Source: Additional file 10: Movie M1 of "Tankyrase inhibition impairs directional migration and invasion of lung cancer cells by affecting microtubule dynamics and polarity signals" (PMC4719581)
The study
The authors block the enzymes tankyrase 1 and 2 in human lung adenocarcinoma cell lines, with two small-molecule inhibitors (XAV939 and JNJ-BJ) or by RNA interference, and test cell movement and the microtubule cytoskeleton.

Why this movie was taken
To look closely at cells at a wound edge with and without tankyrase inhibition. Confluent A549 cells on glass-bottom dishes were scratched with a pipette tip and treated with hepatocyte growth factor (HGF, 50 ng/mL), which stimulates cell movement, in the presence or absence of JNJ-BJ (10 µM). The methods give 24 h inhibitor pre-incubation as the default for the assays. Phase-contrast, no fluorescent marker; 20× objective, one image every 12 s for 60 min. Two fields are shown side by side, presumably one per condition; the panels carry no labels and the text does not say which is which. No clock or scale bar is visible in the frames supplied.

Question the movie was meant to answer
Does tankyrase inhibition change how cells at the wound edge behave during the first hour with HGF, and if so, how?

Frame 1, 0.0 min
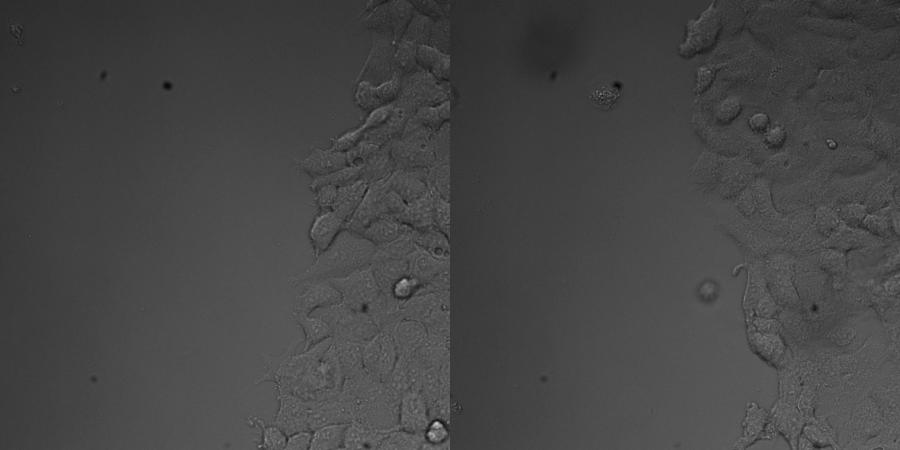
Each field holds a sheet of A549 lung adenocarcinoma cells that has just lost its neighbours on one side. The cells bordering the scratch have a free edge where they can push out a lamellipodium, a thin actin-filled sheet. From other work, HGF drives this by activating the receptor MET, which signals through PI3K and Rac to Arp2/3-branched actin; new adhesions grip the glass, myosin pulls the body forward, and microtubules help keep protrusion on one side. Tankyrases attach poly(ADP-ribose) to proteins such as axin, marking them for destruction. Blocking them stabilises axin, which dampens β-catenin signalling and could also alter microtubules, so the inhibitor may change where or how steadily cells protrude.

At this moment both wounds are open and both edges ragged. In one sheet (left field), many edge cells are compact and sharply outlined, some ending in points or spikes, probably retraction fibres or early protrusions. In the other, the cells look flatter and their borders fainter; faint, thin margins that could be lamellae lie beside a stretch with a smooth, taut border, perhaps held by contractile actin. A few rounded cells may be dividing, dying or detaching. One still image cannot show which margins are advancing, nor whether these differences reflect the drug, local density or focus.

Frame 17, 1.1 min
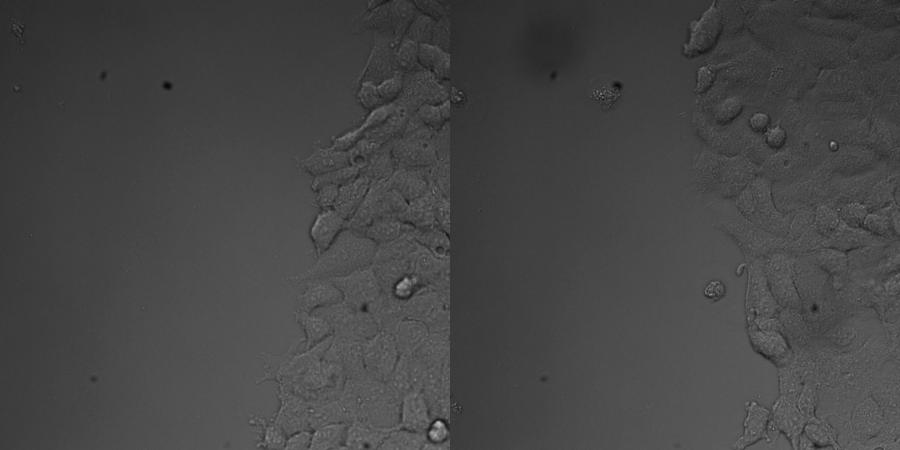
Neither sheet has advanced into its wound after about a minute; if anything, some edge cells are drawing back. In the right-hand sheet, the cells behind the taut border shift inward by roughly a seventh of a rounded-cell diameter, while debris on the glass stays put, so the cells themselves move. Actomyosin shortening where the scratch removed the neighbours would do this, although handling or a temperature change could too. A lamellipodial response could still be too small to see at this magnification, so the lack of advance says nothing yet about tankyrase inhibition.

The clearest event is passive. A round, unattached cell or cell fragment in the wound of the right-hand sheet comes into focus within about half a minute and drifts about a third of its diameter toward the edge. The adherent cells beside it keep roughly the same sharpness, so it is probably sinking toward the glass, likely dislodged by the scratch. Its granular surface could mean it is dying, but it shows no spreading.

Nearby, a small hooked process beside the taut border becomes shorter and thicker, perhaps a loosely anchored retraction fibre or a scrap of membrane recoiling with the cells behind it.

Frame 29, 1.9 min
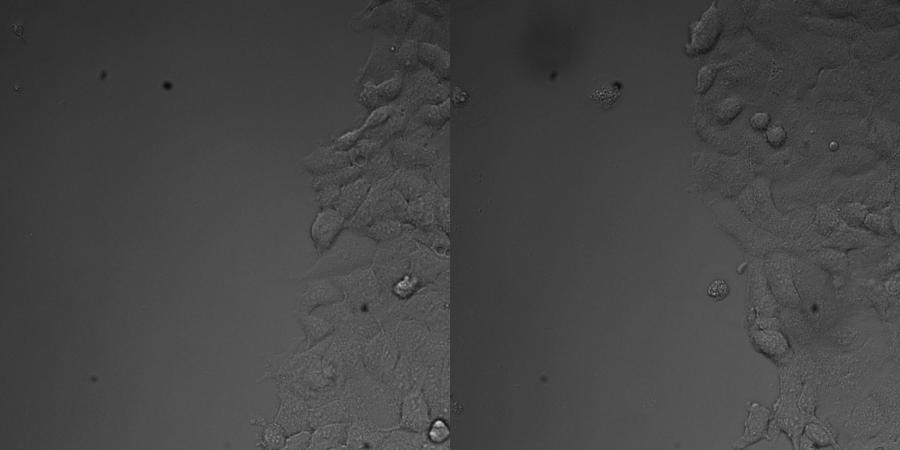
Both edges still fail to advance, and a few edge cells keep creeping back. In the left-hand sheet, the spikes and thin margins of the edge cells fade while the bright rounded cell sitting higher on the sheet gains surface detail. Because these changes occur together and the cell bodies stay nearly in place, they fit a small upward focus shift, not withdrawal of protrusions. The pointed cell keeps its tapered shape, so its tail is probably still anchored to the glass.

In the right-hand sheet, the loose round cell moves about a sixth of its diameter closer to the edge without spreading or changing shape, which supports passive drift and shows it has not attached firmly. The small hook beside the taut border now looks like a short, straighter rod, perhaps a recoiling membrane process. The thick cell bodies behind that border and the teardrop-shaped cell farther along the edge draw in slightly further, and a thin margin is left where the border's upper part had been. That is what contraction against a still-anchored rim would leave. Nothing here yet separates the two conditions.

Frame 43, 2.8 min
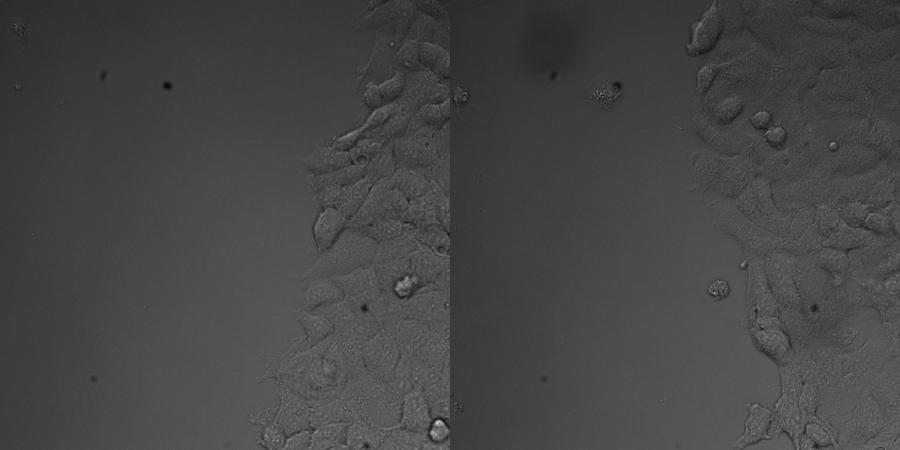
Edge cells are rounding up and pulling back in places, and neither sheet advances. In the left-hand sheet, the cell outlines become sharp again together, mostly by 2.3 min, which supports the reading that their fading was a focus shift. Beyond that shared change, the cup-shaped body near the top of the left edge resolves into two compact, rounded lobes and retreats from its old margin, leaving faint curved lines of membrane in front. The pointed cell also looks slightly slimmer. Both fit contraction with some adhesions still holding, though refocusing sharpens the effect.

In the right-hand sheet, the cells behind the taut border retreat by another tenth of a rounded-cell diameter, about a quarter in all since the start, so that border is yielding inward and not simply held. The loose round cell has almost stopped drifting. It may now rest on the glass or be lightly attached, but it is not spreading. The small rod beside the taut border has become a compact bead, which fits a membrane process retracting or tilting end-on. Since both sheets draw back, no difference attributable to tankyrase inhibition is visible yet.

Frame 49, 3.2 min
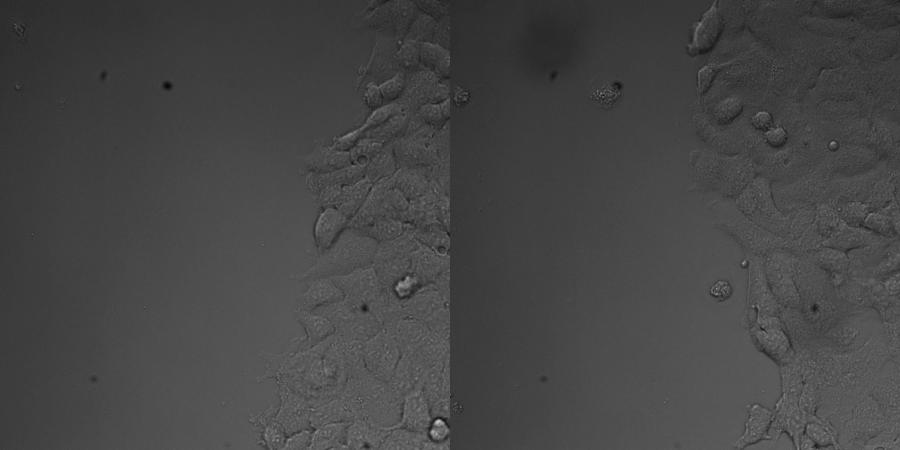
Both sheets are still holding back from the wound, and little changes over less than half a minute. The inward creep of the edge cells is now slow, a pixel-scale movement at most, so it may be ending. At the upper left edge, one cell carries a faint, thin lobe whose outline was not clear at the start, so a little protrusion may already accompany the retraction. This does not bear on whether tankyrase inhibition matters.

In the right-hand sheet, the granular surface pattern of the loose round cell changes while its outline stays round and its place hardly alters. It may be rocking on the glass, although a small focus change could also alter the texture; it is still not spreading. The membrane bead keeps its compact form at the end of the thin, straight margin, so its retraction appears to have finished. That margin stays straight, which fits continued tension but does not prove active contraction.

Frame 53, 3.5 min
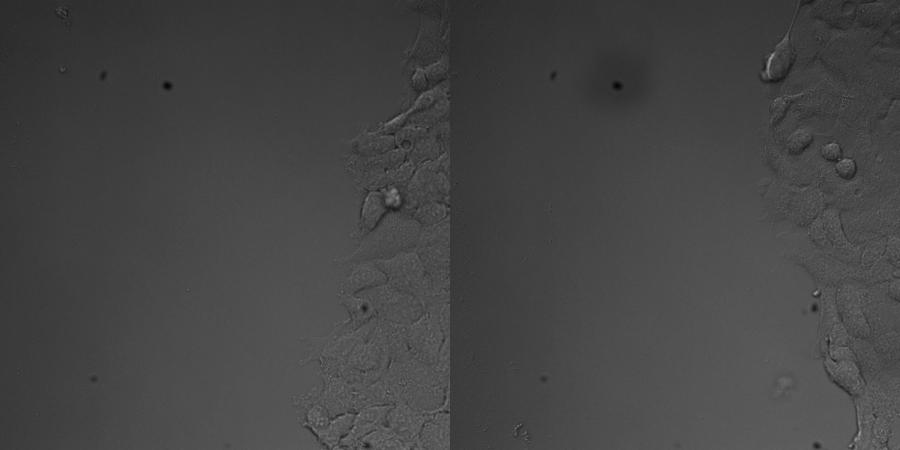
Neither sheet has retracted suddenly, although both edges appear to jump back from the wound. Within one 12 s frame interval, cells and attached debris shift together while specks in the optics stay fixed. The two fields shift by different amounts and in different directions along the wound, so the stage did not simply slip: each dish was probably moved, or one dish was turned. Relative to their neighbours, the edge cells keep their shapes, including the pointed cell on the left and the taut border with its bead on the right.

The disturbance tests adhesion. On the right, the loose round cell is displaced along the wound relative to the sheet and blurs, probably lifted off the glass by moving medium. This confirms that it was barely attached. The paired round cells stay with the sheet, so they are probably anchored. On the left, the bright rounded cell is gone from its place on the sheet, and a similar body now lies against the pointed cell, probably the same one carried there by flow.

Medium or HGF may have been added here. If HGF was, the slow retraction before it is the unstimulated baseline. No drug difference is apparent.

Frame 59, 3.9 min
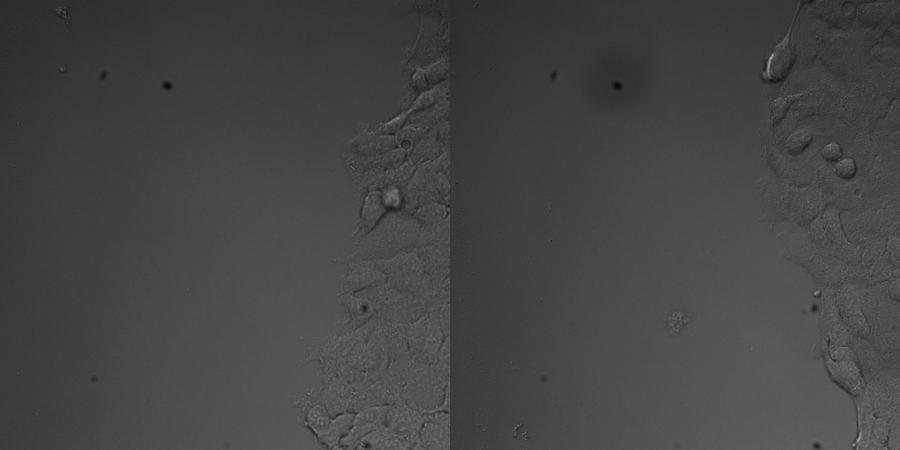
Medium is still flowing over the right-hand wound, and the attached cells withstand it while the loose round cell does not. That cell, presumably the same one, is swept away from the sheet by roughly three of its own diameters in the first 12 s and about two in the next, as if the current is weakening. This reverses its earlier drift and is far too fast for crawling. It also sharpens from a blur into a cluster of granules, so it is probably settling back toward the glass. The lumpy surface could be the blebbing of a dying cell, but that is not proven.

The bright body beside the pointed cell on the left stays put and looks less lobed, so it has probably lodged there and turned or gone slightly out of focus.

Both sheets keep their edges, and the taut border and its bead hold position. The flow supports a medium addition or dish disturbance, but no HGF response or drug difference is visible yet.

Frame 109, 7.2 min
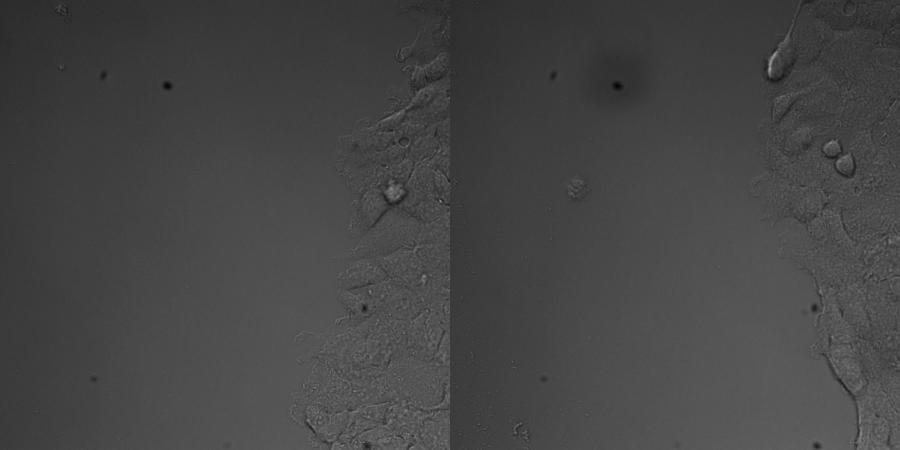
Edge cells have begun to protrude, the first clear outward movement in this movie, and the left-hand sheet leads. From about 4 to 5 min, thin, curved margins spread past the left edge at many points, by about a third of a rounded-cell diameter on average and up to nearly one locally. Curled rims suggest lamellipodia that ruffle where they lift off the glass. Focus may change their contrast, but not carry the margins outward. The onset within a minute or two of the disturbance fits HGF added then and acting through MET, Rac and Arp2/3, though the addition itself is not shown.

In the right-hand sheet, protrusion is local. A thin rounded lobe next to the paired cells has moved out by nearly half a rounded-cell diameter, mostly within the first minute after the jump, and a small frill emerges beside the upper end of the taut border, where the bead is absorbed into the margin. Meanwhile the cells behind that border retreat a little further, so contraction and protrusion coexist there. On the left, the pointed cell loses its hard outline and probably flattens. The paired round cells become slightly angular.

The loose cell stops abruptly by about 6.3 min, probably because it has settled on the glass. If one sheet is treated, tankyrase inhibition evidently does not block this early step, but it might change how widely it spreads along the edge.

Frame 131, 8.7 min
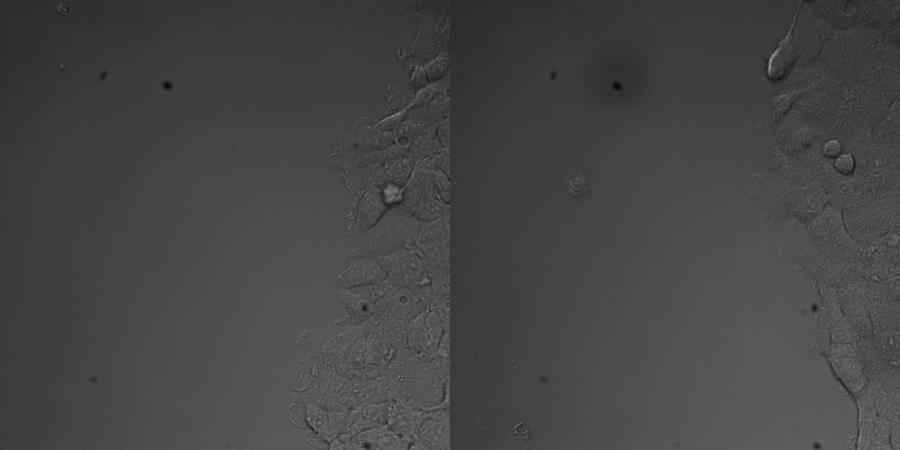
Edge cells in the left-hand sheet are now ruffling as much as advancing. Their smooth, curled rims break into short, rough folds, most clearly beside the bright lodged body and along the lower edge. One margin above that body gains perhaps a third of a rounded cell's diameter, while others barely move. This fits Arp2/3-driven actin assembly outpacing adhesion to the glass, so that unanchored membrane folds back. Folding is not confined to the front: where several cells meet just behind the edge, bright lines join into a star, probably ruffles on the cells' upper surfaces or along their junctions. The lodged body becomes more lobed, perhaps by blebbing or turning.

In the right-hand sheet, the thin margins and fine spikes stay near their earlier positions but fade along with nearby cell borders, so focus or flattening is likelier than withdrawal. The upper part of the taut border softens, while its lower part stays sharp, and the cells behind it have stopped retreating. The paired cells become rounder again, the upper one by about 8 min, so they are not spreading.

Ruffling looks stronger on the left, but the focus difference and unlabelled panels prevent attributing that to tankyrase inhibition.

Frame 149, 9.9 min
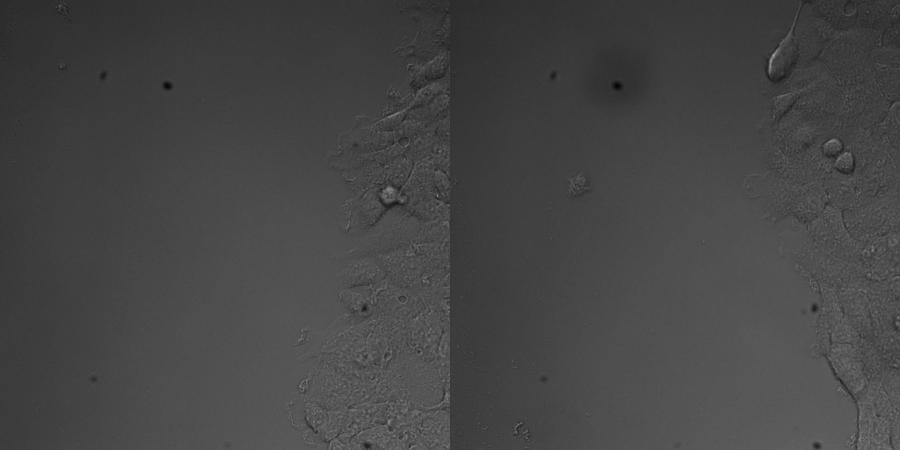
Edge protrusion is now reaching places that had been quiet, while neither wound border advances much overall. In the right-hand sheet, a tiny frill forms by about 9.3 min on the lower part of the taut border, which had been smooth until now, and persists. Contractile actin probably still holds that border straight, with local Rac- and Arp2/3-driven assembly pushing membrane out past it. The frill at the border's upper end stays and looks rounder. Nearer the paired cells, a thin, rounded lobe becomes clearer without moving outward, so it is probably a lamellipodium held in place or slightly better in focus.

In the left-hand sheet, the rough folds become fewer and fainter with little gain in ground. Some ruffles may have flattened or folded back, but cell borders inside the sheet fade too, so focus contributes. The lodged body becomes smoother and grows a side lobe by about 9.1 min, consistent with blebbing.

The left-right difference in ruffling is now less clear, which weakens it as a possible drug effect.

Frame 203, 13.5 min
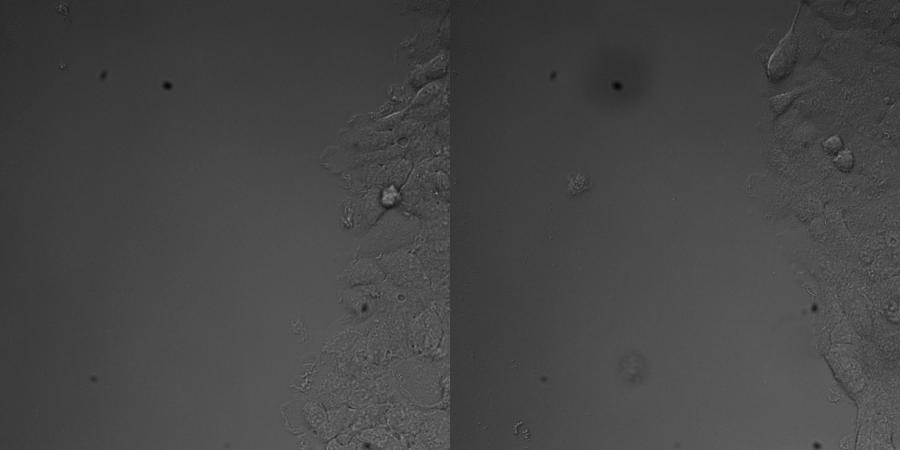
Edge cells in the left-hand sheet are now gaining ground while still ruffling, as expected if branched actin assembly and adhesion are turning some protrusions into lasting ones. The rounded margins above the lodged body and at the lower edge move outward by about a third to half of a rounded cell's diameter. Beside the lodged body, another margin curls into a thick fold, probably membrane that failed to grip the glass. The lodged body itself stays multilobed and keeps changing shape, as a blebbing cell would.

In the right-hand sheet, the thin lobe near the paired cells holds its position. Small folds appear farther along the edge, and the frill at the taut border's lower end grows into a fan more than half a rounded-cell diameter wide. The cells behind the border have stopped retreating and edge slightly outward, so protrusion is beginning to win over contraction there. The upper paired cell becomes angular, possibly blebbing.

An out-of-focus round body drifts along the right-hand wound while the settled loose cell stays put, so medium above the glass is still moving. Averaged along the edge, the left front gains about a fifth of a rounded-cell diameter in this interval and the right about half as much. That difference is small, and treatment remains unknown.

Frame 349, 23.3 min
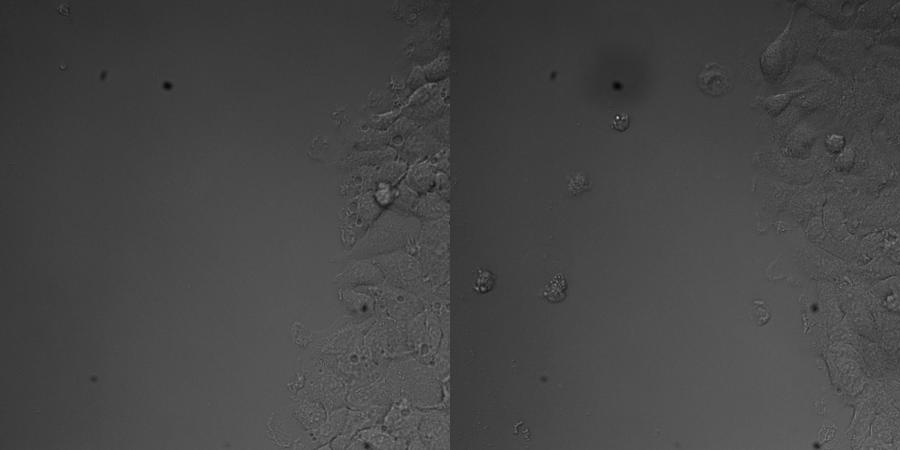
Edge cells in both sheets are still protruding, and those on the left fold membrane behind the front as well as at it. There, the lower margin gains over half a rounded cell's diameter, while the star-shaped fold where cells meet behind the edge, present on and off since about 7 min, sharpens again after 20 min. More ring-shaped vesicles also appear in the front cells. From other work, growth-factor-driven ruffles can close into macropinosomes (PMC4179697), which these vesicles may be, although ordinary vacuoles are possible.

In the right-hand sheet, protrusion has now spread along the edge. The teardrop-shaped edge cell puts out a thin rounded lobe, almost a rounded-cell diameter long by 18 min, and broadens behind it. Thin lobes form between the paired cells and the taut border, and frills line that border's lower end, so its smooth outline is giving way. The lower paired cell begins to lose relief, perhaps by flattening.

Several granular bodies, probably dying or detached cells, have settled in the right-hand wound by 19.4 min and then barely move. One behaves differently: a cell that comes down beside the teardrop-shaped cell at about 18.5 min is ringed by a flat skirt by 20.3 min, so it has probably attached and spread within two minutes. With the right-hand edge now this active, the greater left-hand advance at 13.5 min is weaker evidence of a drug effect.

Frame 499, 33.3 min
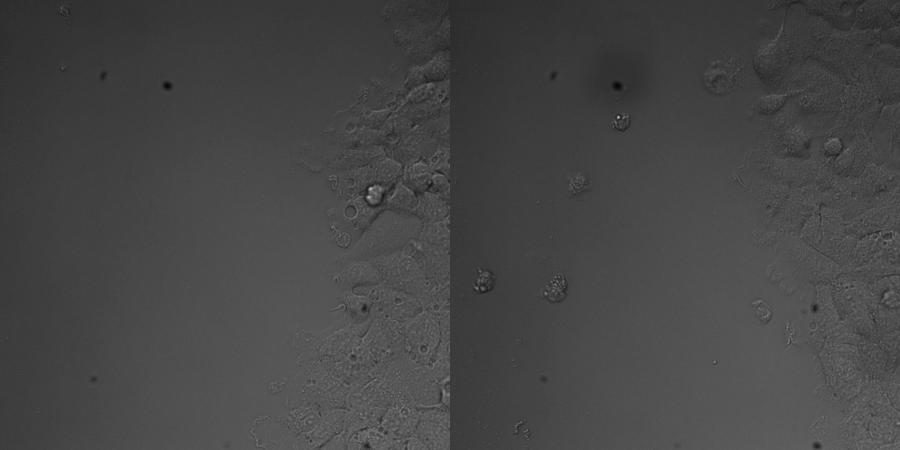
Edge cells in the left-hand sheet are turning ruffles into rounded, probably fluid-filled compartments. Beside the pointed cell, a rough fold opens into a loop at the margin by about 29.9 min, rounds into a dark-walled ring by 30.8 to 31.3 min, tightens slightly, then edges inward while new folds form next to it. This strengthens the macropinosome reading of 23.3 min, although a circular ruffle that never sealed would look similar. Just behind it, a second large ring arises differently: neighbouring small vesicles enlarge and give way to one oval vacuole by about 28.5 min, consistent with fusion, which early macropinosomes are known to undergo (PMC4179697). Meanwhile, lamellipodia along this edge have gained up to one rounded-cell diameter, and the lodged body has moved outward, probably riding on an advancing cell.

In the right-hand sheet, thin lobes also extend, and protruding margins have largely replaced the taut border's lower end. The lower paired cell is no longer distinct, consistent with flattening. The teardrop-shaped cell's ruffles reach across the gap to the isolated skirted cell by about 29.9 min and stay close to its rim, so the two cells are probably making first contact.

Both sheets advance; large rings are more obvious on the left, but treatment remains unknown.

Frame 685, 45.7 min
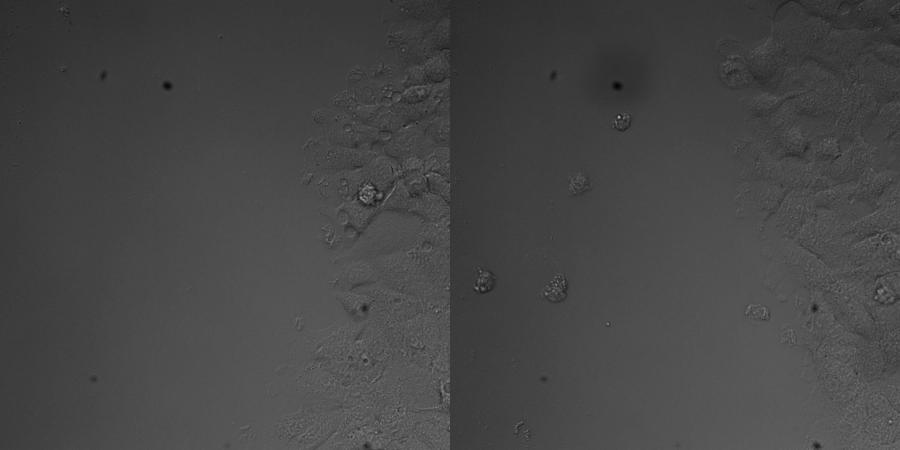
Edge cells in both sheets continue to convert protrusion into new ground, with ruffling still outrunning adhesion at their tips. On the left, rough margins outside the lodged body gain about one rounded-cell diameter, mostly by 41.8 min. They then keep refolding with little further advance, so net gain comes unevenly. The looped ring beside the pointed cell does not last: it shrinks among the folds from about 37.5 min and is gone by 39 min. Behind it, a separate small dark vesicle that appeared at about 36 min enlarges over the same minute and becomes a large round vacuole. The ring's contents may have passed into it by fusion, or the ring may have collapsed while its neighbour grew. Two large vacuoles, this one and the older oval, now lie behind the margin. They fade together after 42.3 min, which is more likely focus than emptying.

On the right, the isolated skirted cell is drawn to the sheet. Between about 34 and 38 min it moves nearly one of the paired cells' diameters toward the teardrop-shaped cell and comes to rest against it, while frills persist on its far side. Contraction through new contacts or its own crawling could do this. The upper paired cell loses much of its rounded relief, probably by flattening. With both fronts advancing, large rings remain the clearest difference, but treatment is still unidentified.

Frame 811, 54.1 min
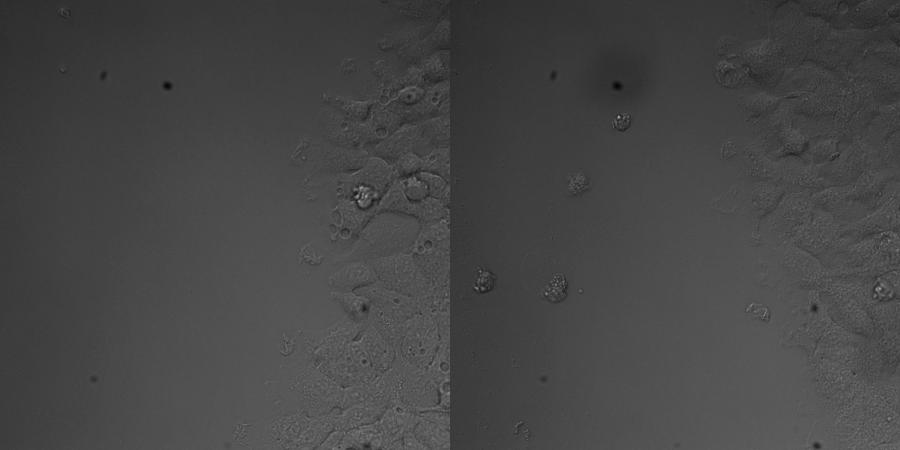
Edge cells in both sheets are still turning ruffles into lasting advance. On the left, the margin below the lodged body, which had been refolding in place, moves outward by about one rounded-cell diameter, and its fold patch advances fairly steadily after 50 min. The next margin up, outside the lodged body, gains less and stalls by about 53 min, so neighbouring cells do not move in step, probably because each balances actin assembly and adhesion on its own.

The two large rings remain behind this front, more widely separated from it, and are crisp again by 50.2 min. This supports focus as the cause of their fading and closed vacuoles, probably macropinosomes, as their identity. A third, smaller vacuole appears beside them at about 52 min, out of a patch of folds at the cell's margin, as a newly sealed macropinosome would. The outer large one narrows from about the same time, perhaps by shrinking or because its neighbours press on it. The lodged body keeps changing its lobes, consistent with blebbing.

On the right, thin folded lobes near the paired cells advance by about one rounded-cell diameter, one of them most quickly after 50 min, so protrusion there matches the left. Large rings remain more obvious on the left, but sharper focus there helps, and treatment is still unidentified.

